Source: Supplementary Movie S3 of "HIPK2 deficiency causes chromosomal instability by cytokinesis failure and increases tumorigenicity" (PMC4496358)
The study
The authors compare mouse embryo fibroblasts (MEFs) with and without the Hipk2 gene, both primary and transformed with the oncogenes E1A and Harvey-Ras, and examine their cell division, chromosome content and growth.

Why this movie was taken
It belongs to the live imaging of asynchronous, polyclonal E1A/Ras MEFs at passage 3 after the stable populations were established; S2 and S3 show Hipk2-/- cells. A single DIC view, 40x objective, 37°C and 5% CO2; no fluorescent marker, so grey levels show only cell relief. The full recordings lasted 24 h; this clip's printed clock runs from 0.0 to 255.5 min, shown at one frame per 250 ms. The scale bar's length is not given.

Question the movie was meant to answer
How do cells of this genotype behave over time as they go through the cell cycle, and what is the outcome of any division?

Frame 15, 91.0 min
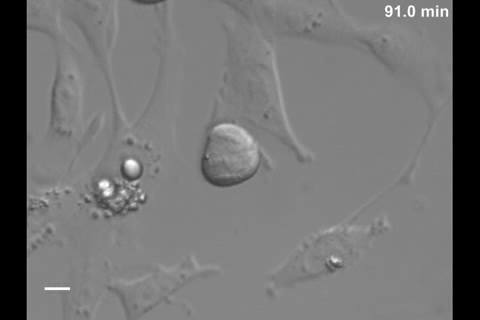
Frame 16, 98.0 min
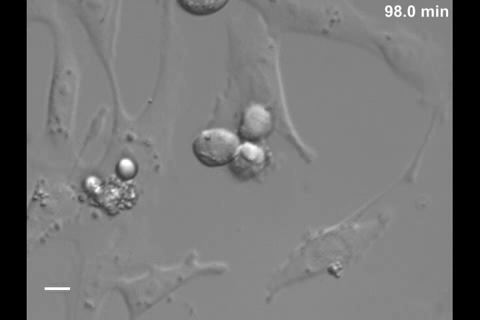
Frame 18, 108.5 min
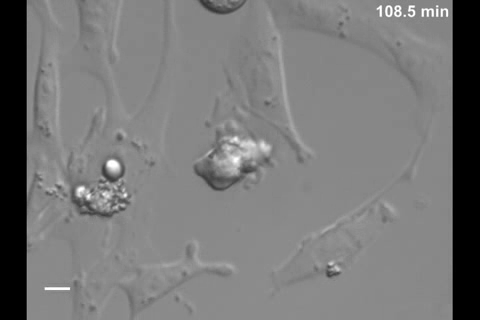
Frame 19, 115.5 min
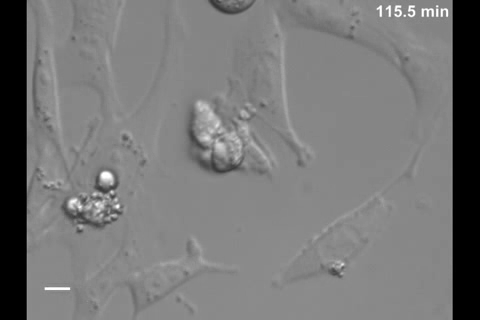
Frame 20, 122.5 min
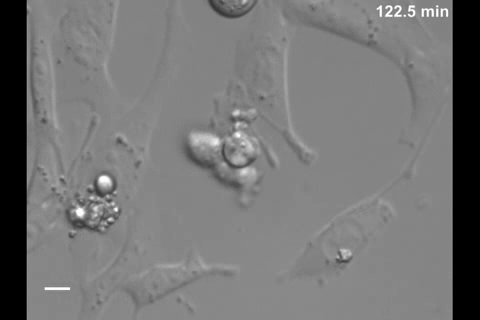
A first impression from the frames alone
A three-way cleavage ends as one sheet with two clear nuclei and probably a third. Seen: a sphere held for about 70 min becomes lopsided at 91 min and three-lobed at 98 min. One continuous sheet with two unequal nuclear outlines is present from 213.5 min, and a third arc lies beside the refractile clump. Known: extra centrosomes give multipolar spindles, and multipolar divisions often collapse back into multinucleate cells. Inference: the cell may already have carried extra centrosomes from an earlier failed division, so this could be a second round of error in a lineage, turning one failure into stepwise gains of ploidy.

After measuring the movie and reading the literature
Three-way division collapses back into one multinucleate cell
In one filmed mouse cell lacking Hipk2, which the authors describe as having two nuclei beforehand, division into three lobes was followed within about two hours by at least two lobes, and probably all three, merging back into one sheet with two clear nuclei and perhaps a third.

What cannot be tested comes first: without markers, this DIC clip cannot show centrosomes, spindle poles, DNA in each lobe or mixing of cytoplasm. Everything below concerns one cell.

The observation holds. The movie is S3: frames match Fig. 1H, so these are E1A/Ras Hipk2-/- MEFs. The cell is a sphere 59-61 px across to 84 min, lopsided at 91 min and three-lobed at 98 min. Three lobes are present again at 136.5 min, and the paper prints a further three-lobed still.

One lobe then spreads left, one stays central, and the third appears to flatten under the upper neighbour as a body with nuclear-like texture. The visible border between left and central lobes goes: contrast on three lines is 24-54 in frames 28-31 and mostly 9-17 afterwards, below the sheet's own edge (23-28), with background near 1. Part of this is flattening. The same test did not show the upper body's border disappearing (12-45 to the end). That body thins to a strip without a visible nucleus while a large nucleus appears in the sheet, but the transfer was not tracked. So fusion of two lobes is well supported, fusion of all three only probable. Two final nuclei are clear; a third arc is half hidden by debris.

The reader's guess of a second error in a lineage gets support from the authors, who call such cells binucleated and cite this movie; the pixels only hint at it. Extra centrosomes are inference. Stepwise ploidy gain is not favoured: passage-12 Hipk2-/- metaphases cluster just below tetraploid, although a >4N tail is marked. S1 and S2 show two-way divisions, but not from cells described as binucleate, so they are not matched controls.

The paper states that binucleated cells 'enter an unhindered mitosis and produce vital progeny' (n=8). In its one illustrated example no clearly separate daughters remain by 255.5 min. Fig. 1H pictures this without describing it, and the plots score only mononucleated mothers (Figs 1D-E, S3, S5) or one versus two nuclei (Fig. 2A). The sentence may still hold for the other seven cells, and 'vital' may mean only survival.

As biology it is familiar. In chrysotile-treated human cells, multinucleated cells enter multipolar mitosis, split and often fuse back; related outcomes are described after asbestos, and tetraploid p53-null MEFs divide multipolarly. What remains is the genotype, in one cell. A useful test would score every binucleate division by genotype with H2B and centrin labels.

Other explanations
(a) Bipolar anaphase with the third lobe a chromatin-free bleb, then ordinary binucleation: 0.15. For: strong polar blebbing in frames 17-23; only two final nuclei are clear. Against: the third lobe is comparable in size, three lobes are present again 38 min later, and three bodies spread. (b) Only two lobes fused and the third separated or ended as the strip beside the neighbour: 0.22. The two clear nuclei would then be the left and middle ones. For: the border with the upper body stays measurable (12-45); the third nucleus was not tracked between frames 31 and 33. Against: the strip in frames 34-35 shows no nucleus, a large nucleus appears in the sheet beside it, and a further arc lies where the left nucleus would be. (c) No fusion, only overlapping thin daughters: 0.1. For: cells overlap here, and flattening itself lowers DIC contrast. Against: left-middle border contrast falls below that of the sheet's own edge and stays low in frames 32-39 with one continuous lower edge. (d) Mononucleate start with spontaneous multipolarity: 0.2. For: two starting nuclei cannot be proved in frames 1-3. Against: the authors call it binucleate. Rivals overlap, so these do not sum to one.

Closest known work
PMC4891019 (opened) is nearest: in chrysotile-treated LC-HK2 and RPE-1 cells, multinucleated cells enter multipolar mitosis, split into 2-4 and often fuse back into bi- or multinucleated cells (its Fig. 3C, E, F). Same: sequence and outcome. Differs: fibres and human lines, not Hipk2 loss in E1A/Ras MEFs. What is left as new: only the genotype, in one cell. PMC5355243 (opened): tripolar division of binucleated cells, and cytokinesis failure of binucleated cells and incomplete multipolar mitoses as sources of binucleated cells, in asbestos-treated human cells. PMC3208627 (opened): tetraploid p53-/- MEFs, multipolar mitosis 38%; same cell type; refusion not found in passages read. PMC6721694 (opened): polyploid cells from cytokinesis failure often divide multipolarly. PMC2289843 (opened): chromosome segregation in multipolar mitoses, including adenovirus-transformed HEK293. Search a check found no Hipk2 paper, other than the source, describing binucleate outcomes.

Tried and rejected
Automatic segmentation of the rounded cell merged the neighbour; replaced by a circle fit. Size comparison with S1/S2 spheres to infer ploidy: rejected, residuals 2.8-5.7 px and scale bars of unknown length. Neck-width measurement: unreliable once the sheet is thin. A single-line border measure was repeated on three lines with background and true-edge controls. The same test applied to the upper body did not show loss of its border, so the claim that all three lobes fused was lowered. Counting nuclei before rounding: suggestive only.

